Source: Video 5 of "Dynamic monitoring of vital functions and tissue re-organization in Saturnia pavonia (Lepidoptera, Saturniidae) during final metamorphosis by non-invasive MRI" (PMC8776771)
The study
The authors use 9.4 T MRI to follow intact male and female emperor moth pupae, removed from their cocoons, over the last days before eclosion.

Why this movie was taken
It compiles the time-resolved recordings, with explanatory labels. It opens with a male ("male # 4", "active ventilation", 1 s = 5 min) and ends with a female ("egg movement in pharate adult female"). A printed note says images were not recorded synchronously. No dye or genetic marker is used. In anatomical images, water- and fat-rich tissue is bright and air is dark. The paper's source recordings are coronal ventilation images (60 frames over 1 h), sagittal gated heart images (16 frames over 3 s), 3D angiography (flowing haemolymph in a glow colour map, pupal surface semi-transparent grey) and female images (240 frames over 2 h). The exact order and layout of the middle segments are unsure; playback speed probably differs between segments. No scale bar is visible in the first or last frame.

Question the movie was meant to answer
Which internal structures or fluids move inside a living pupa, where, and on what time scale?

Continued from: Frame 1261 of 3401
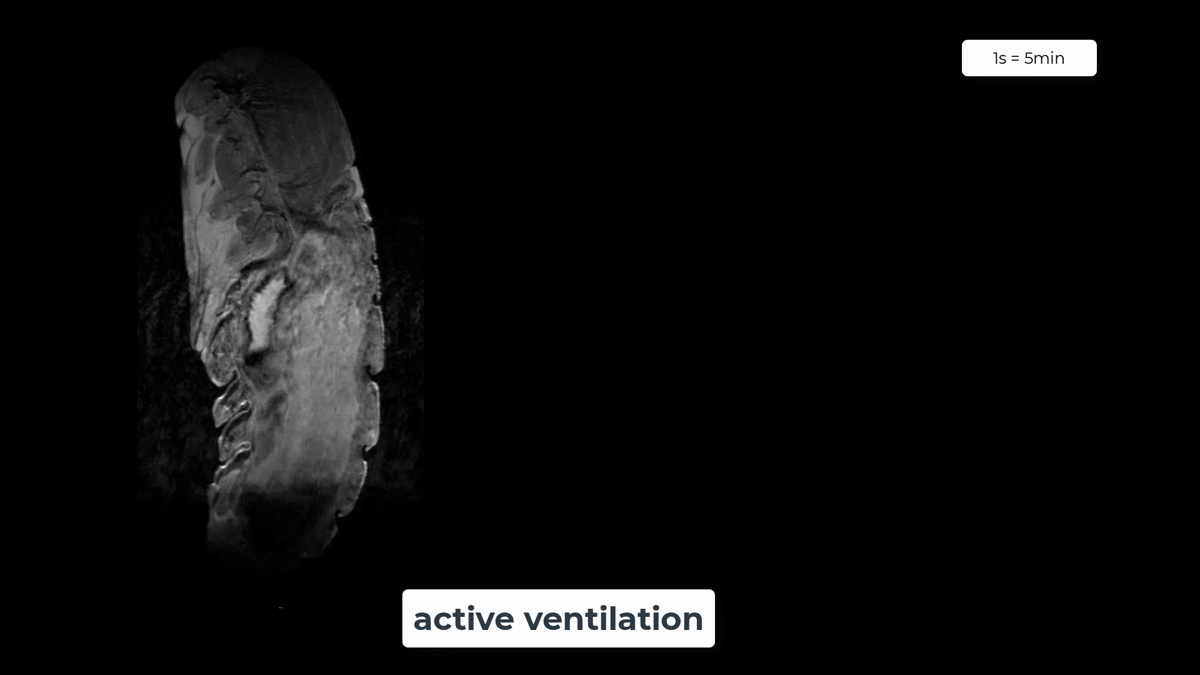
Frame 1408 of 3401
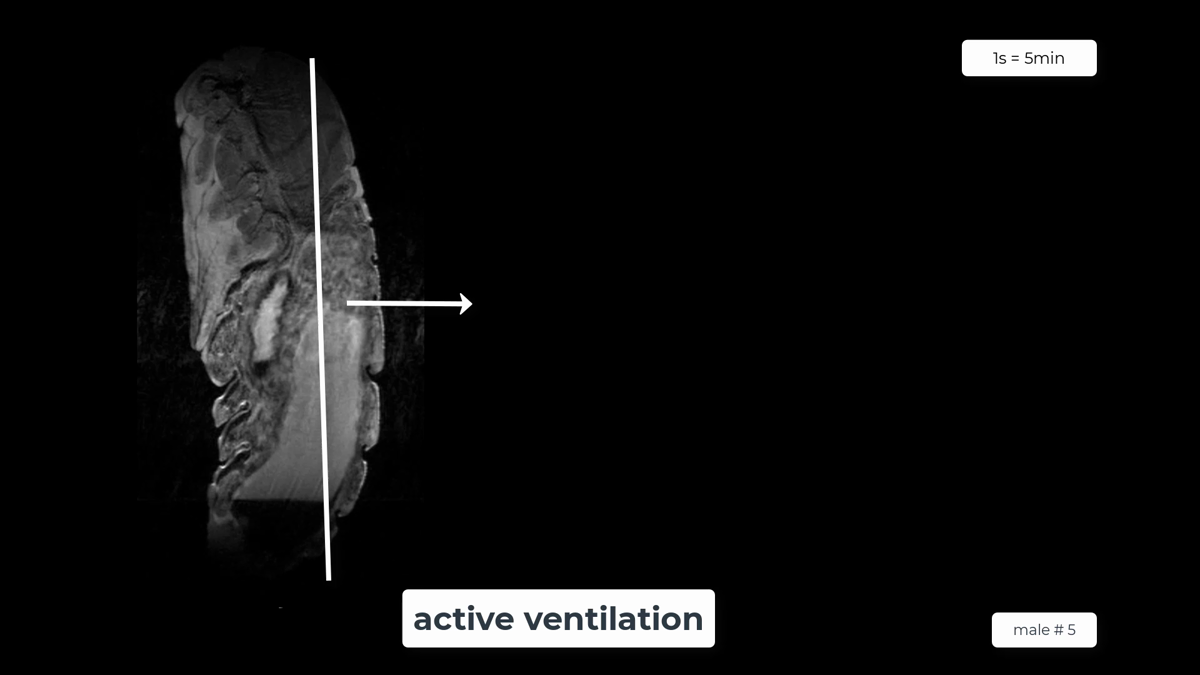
Male 5 also moves his soft organs while the pupal case keeps its shape: the large, smooth compartment filling the back of his abdomen pushes forward and withdraws three times in about an hour at the printed rate. When its front advances, most fully under a bright arched cap, its rear pale-dark boundary moves toward the head and turns hazy or rounded. When it withdraws, grainy tissue, probably fat body, lies in front and the boundary becomes a sharp, flat line. By now it is withdrawn: narrow in front but wide toward the belly at the rear, with grainy tissue where dark space had lain around the serrated body and beneath it.

Abdominal muscle contraction probably shifts and stirs a fluid-filled organ. In the related hornworm moth, the hindgut's rectal sac comes to fill much of the dorsal abdomen before eclosion and holds two settled layers, a precipitate and a clear dark fluid [PMC4900654], so this is probably the rectal sac, and I now favour a second fluid over simple loss of detection. Air sac compression is not clear here. The authors' line marks a plane through this compartment, presumably for the next view.

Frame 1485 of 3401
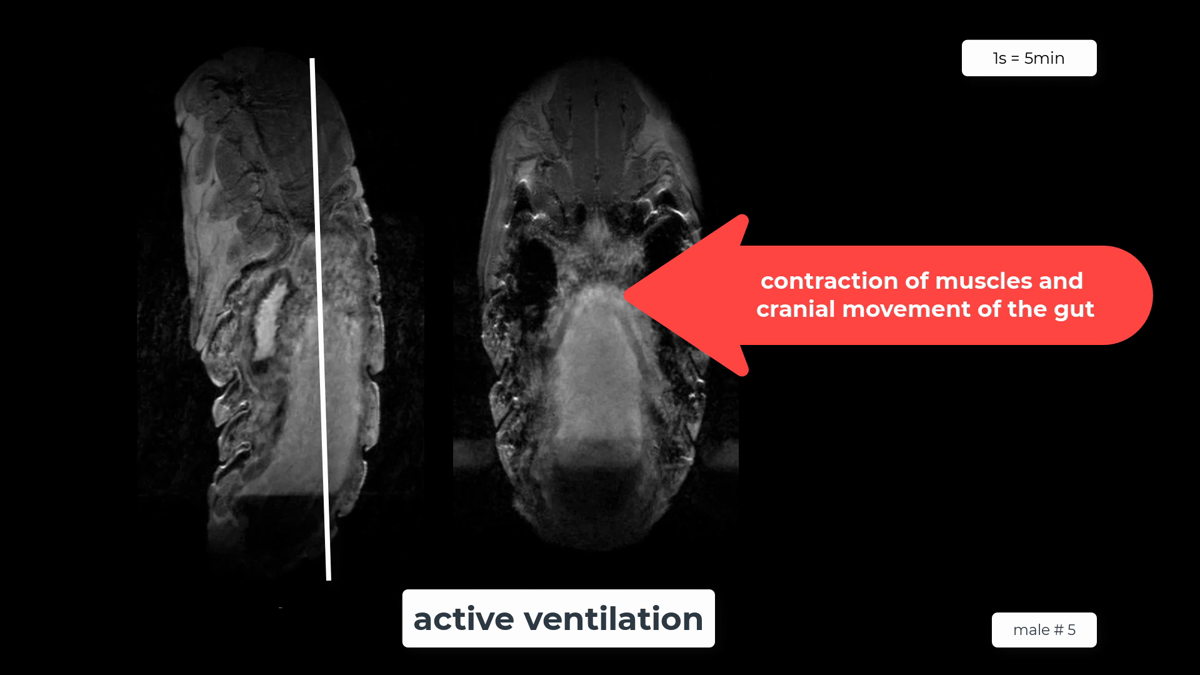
Male 5's gut shuttles along the abdomen nearly as a unit, and the authors' label attributes its forward (cranial) movement to muscle contraction. In the new lengthwise section the pale compartment starts forward, slides toward the tail with a hazy front, then moves toward the thorax within a few scans at standard playback rates and stays there. Its rear pale-dark boundary shifts in the same direction, as expected if both zones are contents of one gut. That favours a second fluid over signal loss at a fixed imaging edge.

The body outline hardly changes, so rear abdominal muscles probably raise haemolymph pressure and push the gut into softer tissue ahead; the contraction itself is not visible. Large air sacs flank the gut, out of reach of the earlier midline cut. They remain open, although the advancing gut probably crowds them. Dark lines between the flight-muscle blocks are probably tracheae, but I cannot show that they widen with this stroke. The two sections cannot be timed against each other.

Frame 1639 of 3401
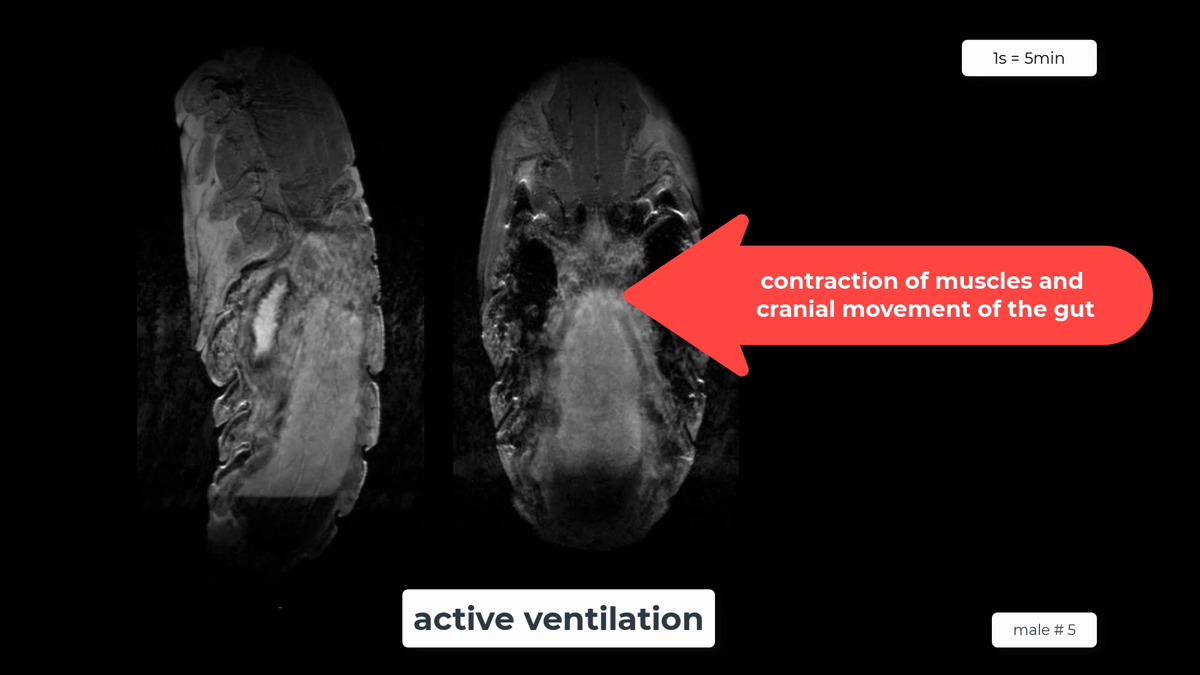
Male 5's gut keeps shuttling, so its forward position was only one phase of repeated ventilatory strokes. In the section with the flanking sacs, the gut withdraws toward the tail, advances again, withdraws more gradually, and is now forward once more. At the printed rate this takes about an hour, and the last forward scans replay the first.

The pale-dark boundary is farthest tailward and sharp at the first withdrawal. It stays sharp for a moment as the gut advances, then blurs, and travels in all by roughly 8 per cent of body length. Now the front is forward while the boundary is broad and diffuse, as expected if two fluids are stirred inside one moving gut. Signal smeared outside the body at this level during some advances suggests motion within a scan, so individual strokes are probably faster than one image.

The back-to-belly section, recorded separately, repeats its own advances under a bright cap and ends withdrawn with a sharp boundary.

The large forward sacs stay open, while soft tissue crowds the smaller pockets behind them to varying degrees. The thoracic tracheae show no clear widening, so coupling to the thorax remains undemonstrated in this male.

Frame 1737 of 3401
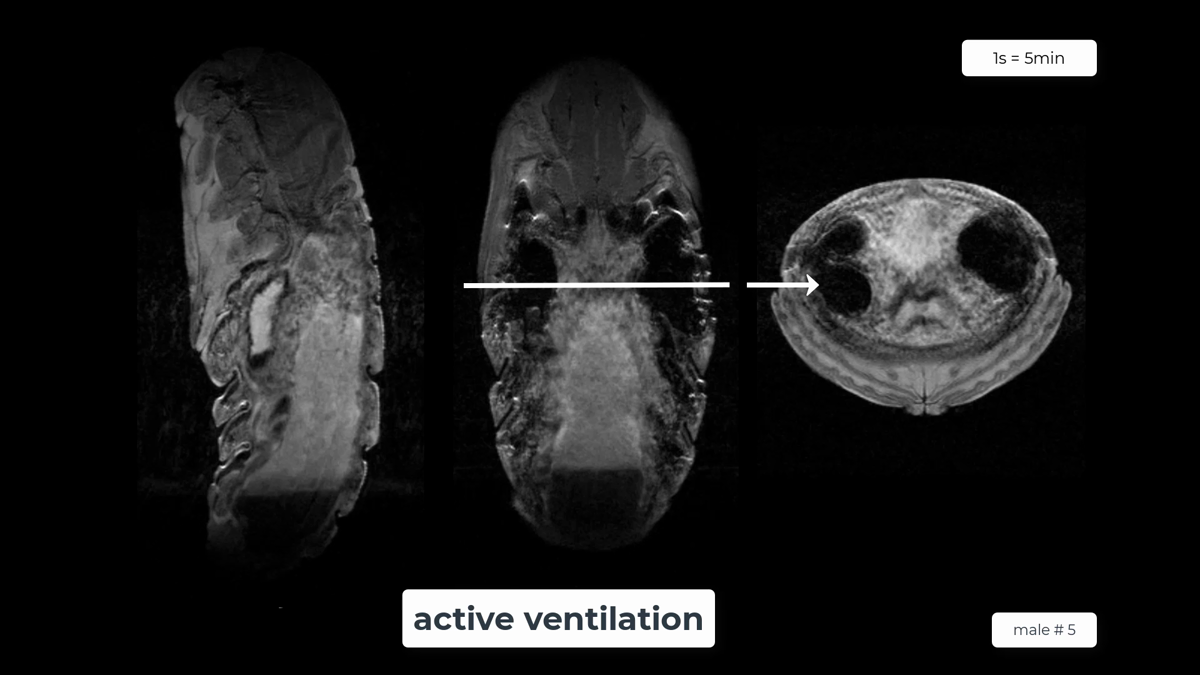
Male 5 keeps driving his gut back and forth, though these long-section scans replay the hour already shown. In the section with the flanking sacs, the gut pulls back toward the tail, pushes forward again for several scans, and has now begun to withdraw once more. Withdrawal brings back a sharp pale-dark boundary, while the later forward phase blurs it, as expected if strokes stir two fluids that settle between them. In the separately recorded back-to-belly section, the gut advances under a bright cap, broadens and then retreats behind grainy tissue, so both planes sample the same kind of stroke.

The new cross-section, through the front sacs, shows air on both sides: one large chamber opposite two lobes split by a thin partition, probably a sac wall or septum. Between them, a smooth bright patch near the back is probably the front tip of the gut reaching this level, and the grainy tissue around it is probably fat body, through which pressure from an advancing gut could reach both sacs. The folded structure near the belly is probably the serrated body seen earlier, strengthening the folded-gut reading. Wings wrap beneath, as in male 4. This slice shows no motion yet.

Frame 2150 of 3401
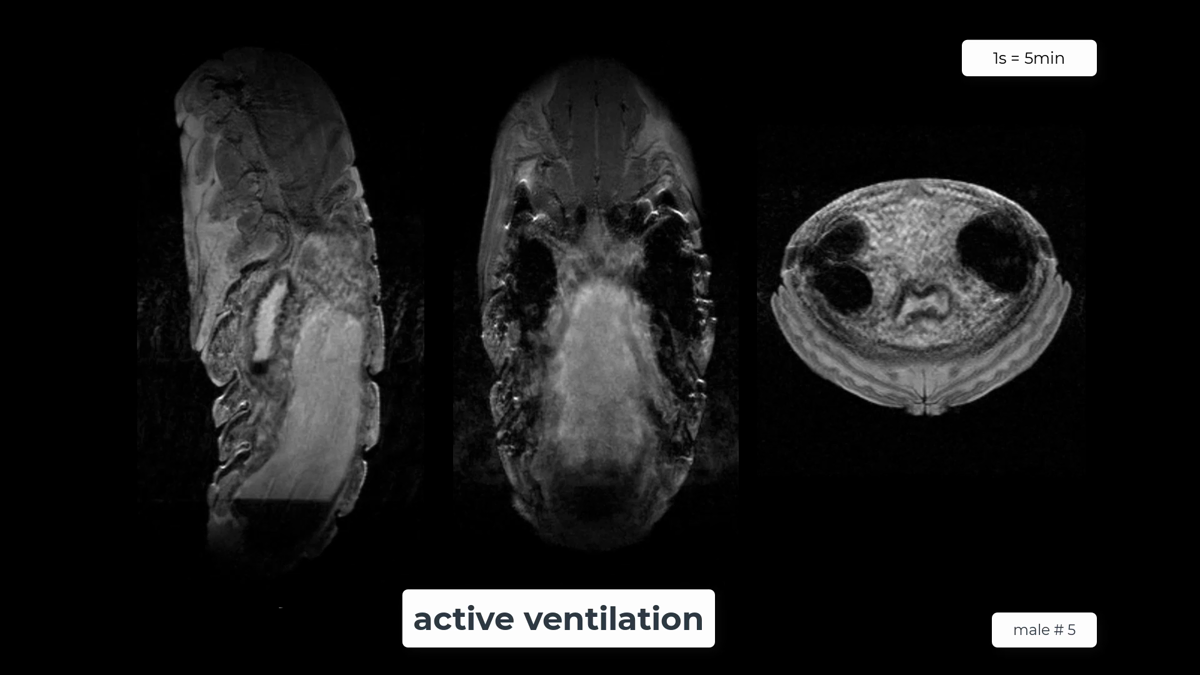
Male 5's gut now proves to move through the plane of the front air sacs. In the cross-section, the smooth bright patch near the back, which the authors label gut, soon gives way to grainy tissue, then returns and leaves repeatedly: a short visit of some five to eight minutes, then, after a gap, a longer one of about a quarter of an hour with a rounded profile. It is now gone again. The gut's front tip is therefore probably sliding in and out of this slice as it shuttles lengthwise, with fat body closing in when it withdraws.

The flanking sacs stay open throughout and hardly change in area when the gut tip arrives, so these strokes probably displace soft fat body more than front-sac air. The current lengthwise section agrees: the gut is forward with a diffuse rear boundary, yet its sacs are clear and dark. Stronger compression may occur farther back or be missed between scans.

The ventral folded organ changes shape too, probably pushed passively. All three views cycle through hour-long recordings nearly three times here, so the repeated visits are two per hour, not many independent strokes.

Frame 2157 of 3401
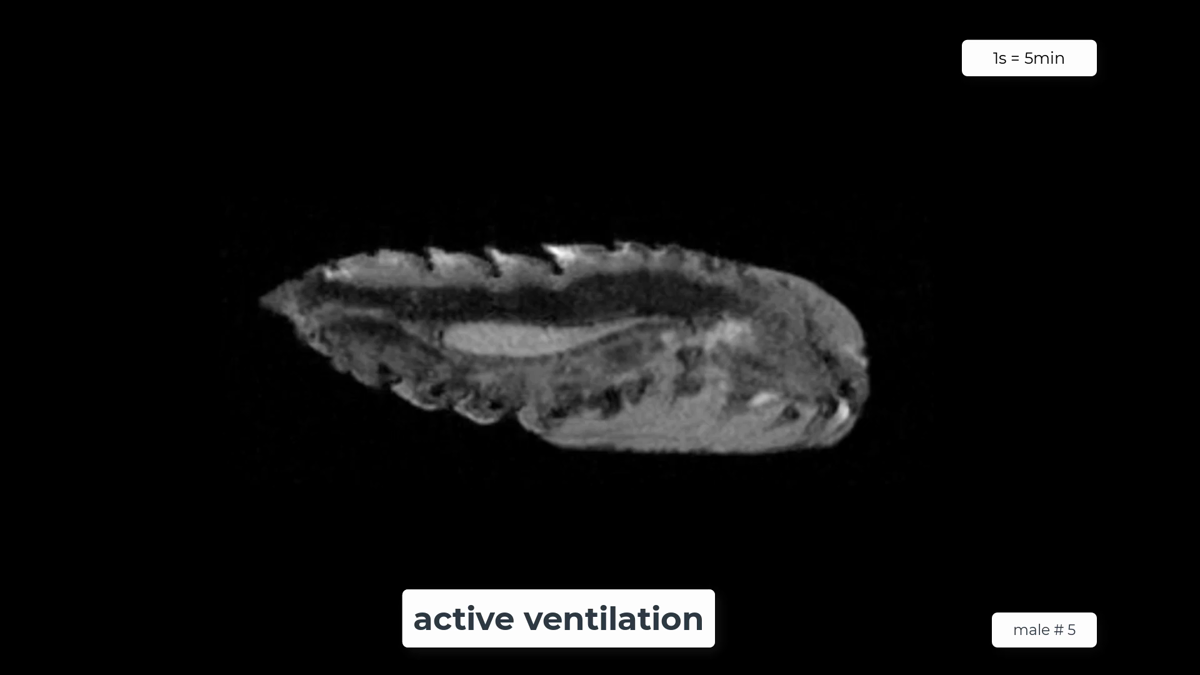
The recording moves to another lengthwise section, so the change reflects a new scan rather than any action by the pupa. The back-to-belly plane shows the thorax and head at the blunt end, wings and appendages probably folded beneath, and the segmented abdomen tapering to its tip. The "male 5" and ventilation labels remain, but may be left over from the last segment.

Beneath the dorsal wall, a long dark band spans most of the abdomen with a bright, smooth spindle under it. Neither can be named from contrast alone: the band is not as black as the surrounding air, so it may be gut holding fluid that gives little signal in this scan, and the spindle may be another gut region or a fluid-filled sac.

In insects the heart is a tube just under the dorsal wall, and this plane would suit following its beat. No pulsation is shown yet, so circulation remains undemonstrated.

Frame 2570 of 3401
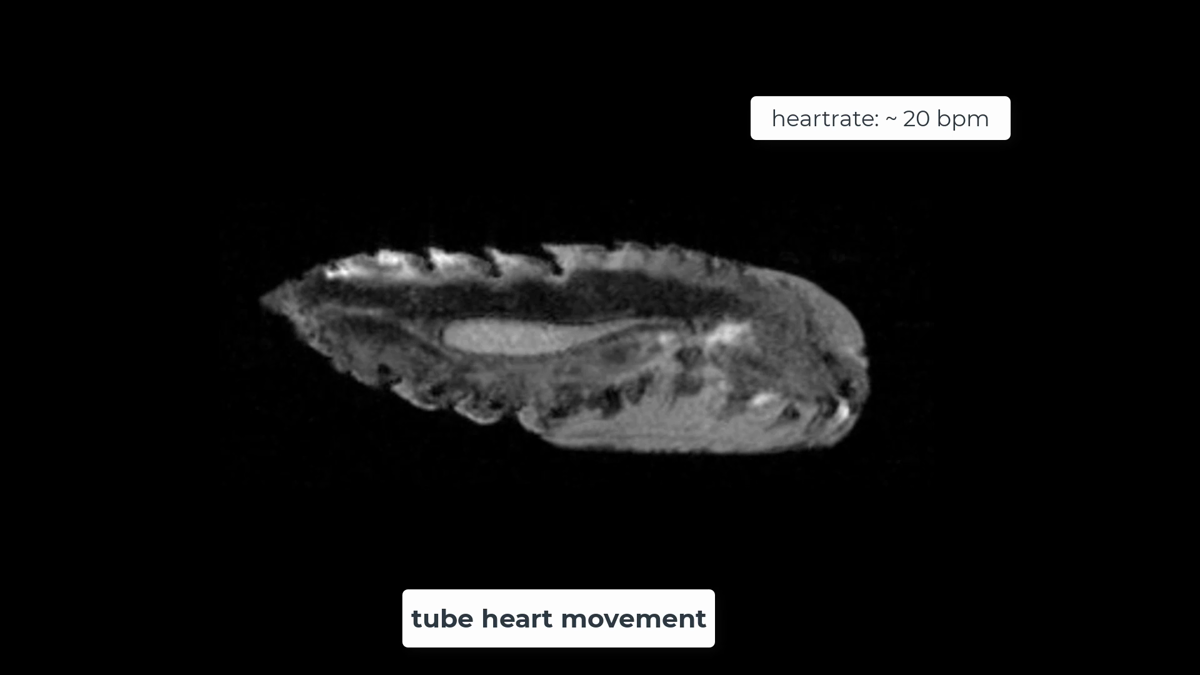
The dorsal heart is now shown at work: in each beat a wave of activity starts near the tail and runs forward along the strip just under the abdomen's back wall. Bright signal appears first in the rear segments, strengthens there, then shifts forward to peak in the front abdominal segments as the rear fades, before the next beat begins at the rear, where it is strongest again now. The inner margin of the strip shifts in the same tail-to-head order, as if successive heart sections contract and refill. The bright signal is probably moving or freshly entering haemolymph, so at this stage the heart is beating headward. The dark band and bright spindle below hardly move apart from the band's dorsal edge. A patch deep in the thorax brightens with the rear heart, perhaps flow in the aorta or nearby sinuses.

The printed rate, about 20 beats per minute, means roughly 3 s per beat, far faster than the minutes-scale gut shuttling. These 16 gated images combine many beats and loop, so individual beats cannot be compared. Resting Lepidoptera periodically reverse their heartbeat [PMC11418177], but no reversal appears in this loop.

The ventilation label in my last note was indeed left over.

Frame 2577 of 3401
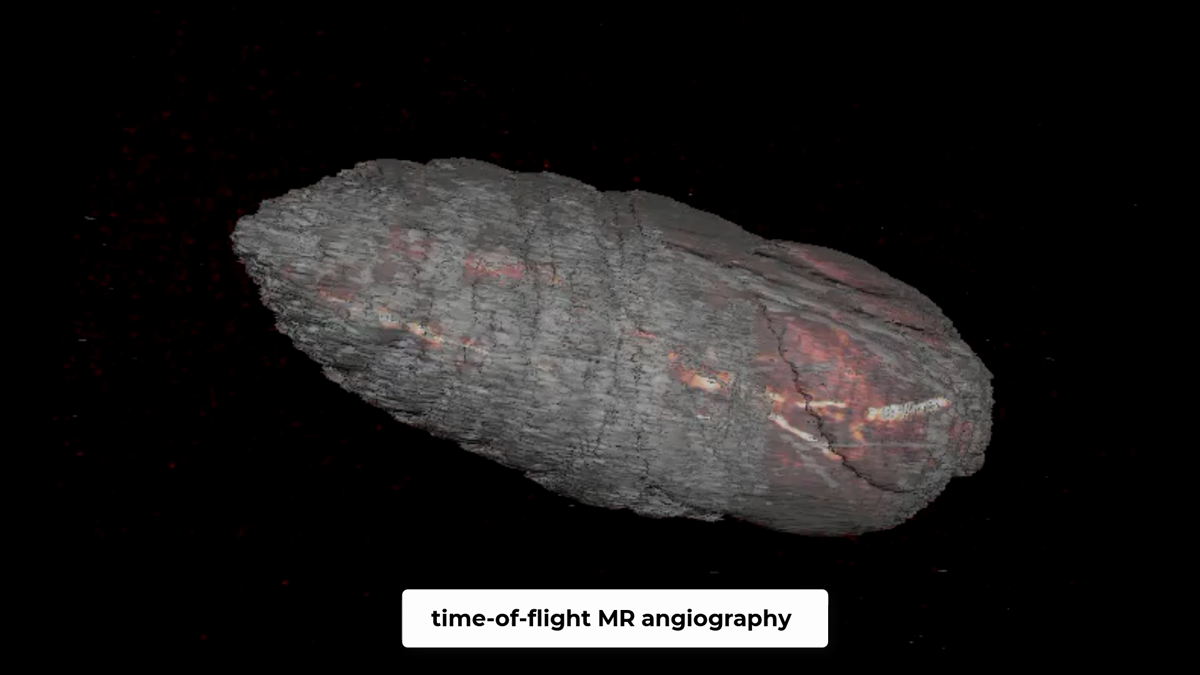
Haemolymph is now mapped by its flow through the whole pupa rather than followed in one slice, so this switch is a new recording, not a change in the animal. In time-of-flight angiography, still tissue is suppressed while freshly arriving fluid shines. Through the semi-transparent pupal surface, the strongest signal forms narrow streaks in the thorax, surrounded by a weaker, diffuse glow. Shorter, broken streaks continue into the abdomen and toward its rear.

The elongated streaks probably mark confined flow, perhaps in the heart and its forward extension, the aorta. The diffuse glow may be slower haemolymph percolating through open sinuses around the flight muscles, since insects lack capillaries, but incompletely suppressed fat could also contribute. Gaps need not mean breaks in the vessel: slow flow, flow within the imaging slice or overlying surface could hide it.

The thoracic streaks make flow a likelier source of the earlier bright thoracic patch. Neither direction nor individual beats can be read from this view.

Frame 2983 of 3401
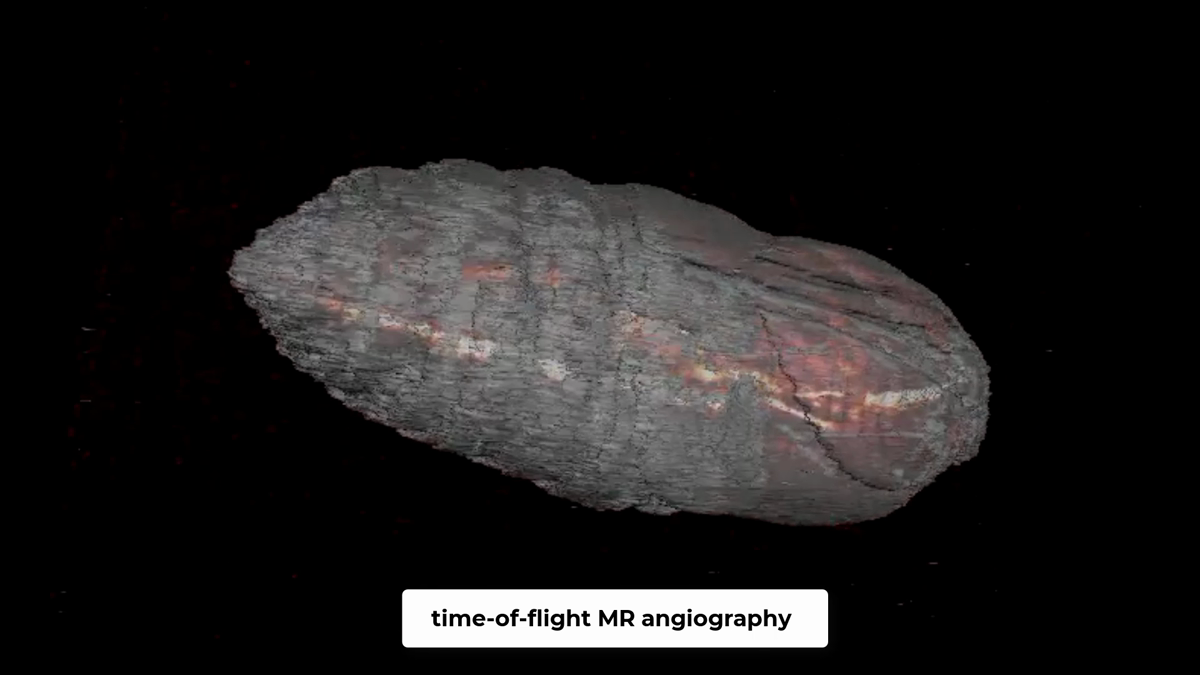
The pupa's flow map resolves into a dorsal vessel, a looped course in the thorax and a separate ventral stream. While the surface is rendered clearer, before it turns opaque again, an almost unbroken bright tube runs beneath the back wall of the abdomen to the thorax, surely the heart seen beating earlier. Ahead of it, a narrow channel climbs obliquely, makes a hairpin turn and continues toward the head. This matches the aortic loop known in other moths, which rises between the flight muscles toward the back. My earlier impression that the thorax carried the strongest signal was wrong: the surface hid the abdominal heart.

A broader, ragged stream lies nearer the belly, strongest at the front of the abdomen and fading rearward. It probably marks haemolymph in the open ventral sinus, perhaps returning toward the rear after the heart's headward beat; hornworm pupae also show flow along the ventral diaphragm by MRI [PMC3061581]. Fainter strands and a curved band near the thoracic edge may be flow around flight muscles or in folded appendages.

The view only rotates and changes transparency around fixed anatomy, so the streaks brightening are not heartbeats, and this map alone gives no flow direction.

